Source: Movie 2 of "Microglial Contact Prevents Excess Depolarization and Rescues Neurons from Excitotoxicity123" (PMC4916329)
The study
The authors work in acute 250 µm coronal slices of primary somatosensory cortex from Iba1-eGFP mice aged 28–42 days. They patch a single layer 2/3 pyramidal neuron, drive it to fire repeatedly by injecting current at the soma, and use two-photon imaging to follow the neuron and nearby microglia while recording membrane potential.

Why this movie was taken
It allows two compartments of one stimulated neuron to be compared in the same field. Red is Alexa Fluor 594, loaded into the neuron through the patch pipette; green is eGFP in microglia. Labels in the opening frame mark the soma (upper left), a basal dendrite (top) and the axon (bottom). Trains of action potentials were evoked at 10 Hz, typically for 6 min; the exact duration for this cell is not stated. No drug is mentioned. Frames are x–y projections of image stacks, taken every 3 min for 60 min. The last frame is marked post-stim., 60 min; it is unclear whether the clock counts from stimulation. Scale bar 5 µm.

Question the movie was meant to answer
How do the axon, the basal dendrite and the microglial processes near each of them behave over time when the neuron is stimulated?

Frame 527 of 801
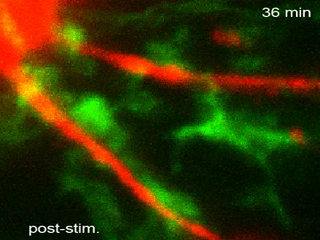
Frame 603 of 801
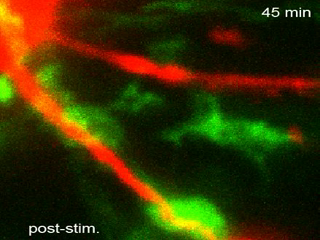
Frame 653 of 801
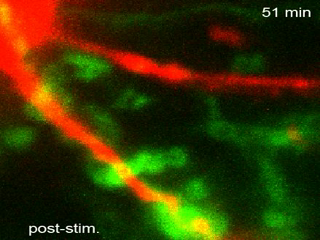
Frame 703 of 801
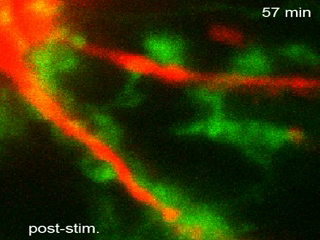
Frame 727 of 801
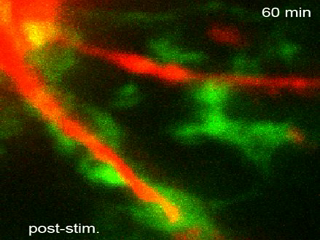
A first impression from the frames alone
The axon bends, beads and then loses its dye at the bend, leaving a blunt tip. Frames: the shaft makes a sharp sideways step at 45-48 min. A bead lies beyond the step at 48-51 min, joined by a dim, thin link at 51. From 54 min the bright shaft ends in a rounded tip close to the earlier bend, with only faint, offset signal beyond at 60 min. The microglial signal is fading by then, so it does not hide the axon. Inference: the contact may constrict or sever the axon, a swollen axon may fragment by itself, or the shaft may leave the imaged depth. If real, this complicates a purely protective reading of wrapping.

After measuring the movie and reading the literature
Wrapped axon thins, then ends in a stump
In both movies of the study (2 of 2), the dye-filled axon of a stimulated nerve cell thins inside a ball of microglia and its far part loses dye; in this movie it ends as a blunt stump, though whether the microglia cut it is untested.

Three tests that would settle this cannot be run on the files: whether the axon is still continuous (z-stack or bleaching), whether microglia cause the break (swollen axons without microglia), and whether spikes still pass. What follows is what can be seen in two axons, one per movie.

A hard-driven cortical neuron swells along its axon, and microglial processes ball up around it. In Movie 2 the axon then steps sideways (45-48 min), carries a bead beyond a dim link (51), and by 57-60 min ends as a rounded stump with faint patches beyond. The observation is confirmed: the field is steady, no segment is repeated, and the thinnest cross-section falls from 0.71 of the proximal shaft at 42 min to 0.13 at 60. The same measurement on the dendrite shows no break. One time stamp, '69 min', is a mislabelled 27 min.

The stretch had thinned before, to 0.36 in the first ball, and later widened to 0.71. Thinning goes with local microglial signal from 12 to 51 min (rho -0.62), but less so when the last frames are included (-0.42), and the axon was widest while microglia were returning. So the association is real but loose.

Movie 1 agrees in part: the axon fades inside its ball and beyond, leaving a thin displaced thread. But a later break forms with little microglial signal. Of three breaks in two axons, two lie in a ball and one does not. Self-fragmentation therefore remains a strong rival.

Fig. 3A appears to show the Movie 2 cell, stump included. Its voltage returns to rest at about 53-56 min, as the link disappears. This is one coincidence; across the record, neck width and voltage are unrelated (rho 0.13).

The idea is already in the paper, which says microglia 'wrap and pinch off' axons, speaks of electrical uncoupling and of 'excising' damage. It treats this as protection of the soma, so the stump does not contradict it, but it is a cost the figures leave unremarked. All five figures were opened; none measures continuity. Other opened papers describe nibbling of small axon pieces or processes gathering on injured swellings.

Left as new is a description: one axon that thinned, recovered and then ended in a stump. The gap is below the stated resolution and the far axon leaves the frame. Loss of effective continuity is likely; active cutting by microglia is undecided.

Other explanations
1. The swollen axon beads and fragments by itself while microglia gather. For: 1 of 3 breaks, the upper one in Movie 1, has little green; neck widest while green was rising; beading is a standard injury response (established knowledge). Against: 2 of 2 first breaks lie in the ball. About 40%, not separable from microglial pinching here.
2. The shaft shifts out of depth or out of the frame. For: kinks at 45-51 min, nearby frame edge, offset patches at 57-60, sideways thread in Movie 1. Against: drift under 0.5 px, steady dendrite, stacks about 11-15 um deep. About 20%.
3. Thread below resolution, still continuous. For: gap smaller than stated resolution, Movie 1 thread. Against: distal dye dims although the pipette supplies dye. About 25% within the main reading.
4. Green masking, scaling, bleaching, repeated frames. For: bleed-through and saturation exist. Against: green is fading when the gap appears, proximal red is steady, all segments differ. Under 5%.

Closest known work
Nearest: PMC4916329 (source, opened). Same: apparently the same cell, with pinching off and excision proposed and taken as protective. Left as new: only the description and timing of this break, the earlier thinning with recovery, and the distal dye loss in Movie 1.
PMC5964317 (opened passages): microglia pinch and engulf bits of axon, about 250 nm, in hippocampal cultures; no severed trunk, no hyperactivity.
PMC7963485 (opened passages): microglial trogocytosis of Xenopus axons in vivo; the passages read report no severing after hyperactivity.
PMC8128155 (opened passages): review citing the source for wrapping and repolarisation; severing not mentioned in the passages read.
PMC11326398 (opened passages): microglial processes converge on injured axonal swellings in fixed human tissue.
PMC6158363: abstract listing only, not opened.

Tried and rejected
Rejected: neck width tracks voltage (rho 0.13, p 0.62). Rejected: the axon simply recovers as the ball withdraws (at lowest green the neck was still 0.48). Rejected: drift, repeated frames, bleaching or green masking as the whole cause. Rejected: the stump retracts (its bright end moves slightly outward). Dropped: aligning Movie 1 with Fig. 4A, as the clock offset is not given. Fig. 4D's conductance drop to about 0.35 is pooled from 3 neurons and larger than loss of an axon readily explains (inference), so it is not counted as support.

